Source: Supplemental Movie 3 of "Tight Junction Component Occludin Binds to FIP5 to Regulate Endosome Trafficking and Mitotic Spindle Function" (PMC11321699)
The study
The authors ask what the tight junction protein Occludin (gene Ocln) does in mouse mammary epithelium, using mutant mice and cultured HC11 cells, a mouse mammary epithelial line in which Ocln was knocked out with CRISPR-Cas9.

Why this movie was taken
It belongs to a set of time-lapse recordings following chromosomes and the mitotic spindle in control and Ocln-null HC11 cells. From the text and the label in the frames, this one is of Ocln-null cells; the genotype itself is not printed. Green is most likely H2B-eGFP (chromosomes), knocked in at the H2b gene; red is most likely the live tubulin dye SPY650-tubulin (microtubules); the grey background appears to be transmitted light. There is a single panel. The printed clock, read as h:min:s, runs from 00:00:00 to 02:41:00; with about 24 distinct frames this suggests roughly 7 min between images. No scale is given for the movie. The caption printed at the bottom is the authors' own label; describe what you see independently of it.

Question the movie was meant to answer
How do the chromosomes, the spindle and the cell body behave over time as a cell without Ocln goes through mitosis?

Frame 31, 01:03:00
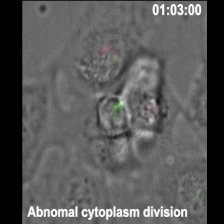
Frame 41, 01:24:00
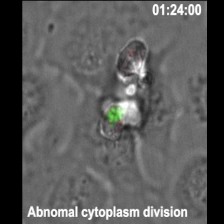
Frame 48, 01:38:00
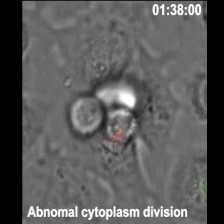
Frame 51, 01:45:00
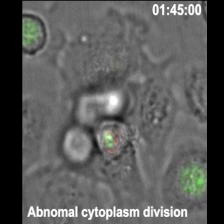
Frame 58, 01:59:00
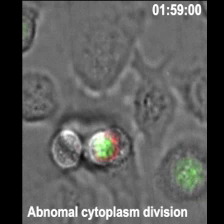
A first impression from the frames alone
Blebbing is strongest while microtubule signal is nearly absent, and it calms as microtubules return. Seen: the tubulin cone is bright at 00:56. It has vanished at 01:03 and is nearly absent at 01:10, when H2B is bright and well in view, so defocus alone is a weak explanation at 01:10. Small blebs cover the cell at 01:10 and large lobes rearrange through 01:24, with only weak tubulin beside the chromatin. Tubulin returns as a band from 01:31 and a crescent by 01:59, while the outline becomes round and smooth. A telophase cell would normally have a dense midzone at this stage. Established: microtubule loss releases GEF-H1, which activates RhoA and cortical contraction, and GEF-H1 can be held at tight junctions through cingulin. Inference: premature or excessive spindle disassembly, perhaps with poorly sequestered GEF-H1 in a junction-defective cell, could turn division into a global contraction. The reverse order, contraction disrupting the spindle, is also possible with 7 min sampling.

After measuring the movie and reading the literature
Blebbing cell's missing microtubules are partly out of view
One dividing mammary cell without Occludin bubbles violently just as its microtubule signal disappears, but its chromosomes and its neighbours fade from the image at about the same time, so the movie cannot show that losing microtubules causes the bubbling.

The tests that would settle this could not be run: there are no z-stacks, no faster sampling, no control cell in which blebs can be scored, and no measure of GEF-H1, RhoA or myosin. What follows rests on one cell, plus one cell in each of three other movies.

The first reader saw something real. The tubulin cone of 00:56 is gone at 01:03, and at 01:10 small blebs cover the surface. Red in the cell falls 98% in one interval and is near its earlier level only at 01:59.

The reader set focus aside because H2B was 'well in view' at 01:10. It was bright, but only about 15% of the chromatin signal seen at 02:27 was in the plane. H2B had fallen 89% at 01:03 and read zero at 01:17. Green from neighbours was zero from 01:10 to 01:31 and back at 01:45. The likely geometry, inferred, is two daughters at different heights with any midzone out of plane; the paper reports more tilted spindles in null cells (Figure 3H-K).

Some evidence goes the other way. At 01:10 and 01:24 red is reduced more than green, red returns at 01:31-01:38 while green is low, and transmitted-light sharpness does not follow the loss. Some true tubulin loss is therefore likely. It may be normal: one null cell dividing cleanly in Movie 1, in focus, drops from red/green 0.69 to 0.16 in 6 min.

The timing is also loose. Smooth lobes replace fine blebs by 01:24-01:38, with tubulin at 12-19% of its starting value.

The full sequence repeats in 0 of 3 scorable movies. Movies 4 and 9 do bleb or lobe at exit, with tubulin falling or low, which partly favours the reader. But Movie 9 was equally low for at least 9 min before dense blebs and still blebs beside a bright midzone. Movie 2 is smooth in 10 of 10 low-tubulin images, yet its focus changes at the same step; it shows how a plane change mimics microtubule loss, not what real loss does.

Blebbing at mitotic exit is known (PMC8065111), as is its excess in cortical mutants (PMC6933522). A microtubule drug causes blebs through GEF-H1 in other cells (PMC7339229). The paper shows this cell as abnormal cytokinesis and omits the bleb image (Figure 3D); Figure 7C shows another lobed null cell.

Blebbing with low in-plane tubulin is seen; its cause is untested. I favour a viewing effect plus ordinary mitotic exit (about 65%), with a genuine exit-timed trough next (about 20%).

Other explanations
1. Real telophase microtubule trough plus blebbing, both timed by mitotic exit, little defocus (about 20%). FOR: Movie 1 trough; low tubulin beside in-plane chromatin at 01:10 and 01:24; Movies 4 and 9. AGAINST: H2B and neighbour loss.
2. Microtubule loss releases GEF-H1 and RhoA drives the blebs (about 9%). FOR: established for a microtubule drug in endothelial cells (PMC7339229); same 7 min interval here; low or falling tubulin around blebbing in 2 of 2 other blebbing cells. AGAINST: Movie 9 has equally low red for at least 9 min before dense blebs; calming precedes most red return. Movie 2 is only a weak counter-example, because its loss looks like focus and it is not in anaphase. Nothing measures GEF-H1, RhoA or myosin.
3. Contraction disrupts or displaces the spindle (about 4%). 7 min sampling cannot order them.
4. Death or rupture (about 2%). AGAINST: two round nuclei with perinuclear tubulin at 02:27-02:41.
Occludin-specific loss of junctional GEF-H1 holding: one shFip5 cell blebs similarly, and the paper reports OCLN is expressed in Fip5 knockdown cells as in control. One cell only, so weak evidence against.

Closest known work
Nearest opened: PMC8065111 (passages): control mammalian cells bleb at their poles in anaphase, astral microtubules promote it through DIAPH1 loss, and DIAPH1 depletion increases blebs. Same: blebbing at mitotic exit and its excess. Differs: microtubules promote polar blebs there, the opposite sign.
PMC6933522 (passages): CLIC1/4 knockout gives abnormal polar blebs and furrow regression. Same: knockout, blebs, failed cytokinesis. Differs: ezrin and cortex attachment.
PMC7339229 (passages): microtubule-depolymerising drug causes blebs through GEF-H1/Rho/ROCK. Same: proposed pathway. Differs: drug-treated endothelial cells, not mitotic exit or Occludin.
PMC8490981 (opened, no match for bleb or nocodazole): cortex polarisation at mitotic exit.
PMC8445606 (abstract opening only): cingulin localises GEF-H1 at endothelial tight junctions; no division.
Left as new: only that one Ocln-null cell blebs over its whole surface at exit, which is descriptive and without a control.

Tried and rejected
Automatic outline segmentation as a bleb index: merges cells, unusable. Threshold effect: outside-cell green at 01:10-01:31 is 0 at threshold 5 and at most 384 at threshold 0. Bleaching: rejected, both channels recover. Dead red channel at 01:03: rejected, red is present outside the cell. Transmitted-light sharpness as proof of a focus shift: failed, it does not follow the loss. Movie 2 as a clean test of microtubule loss without blebs: withdrawn after viewing all ten images, because focus changes at the same step.

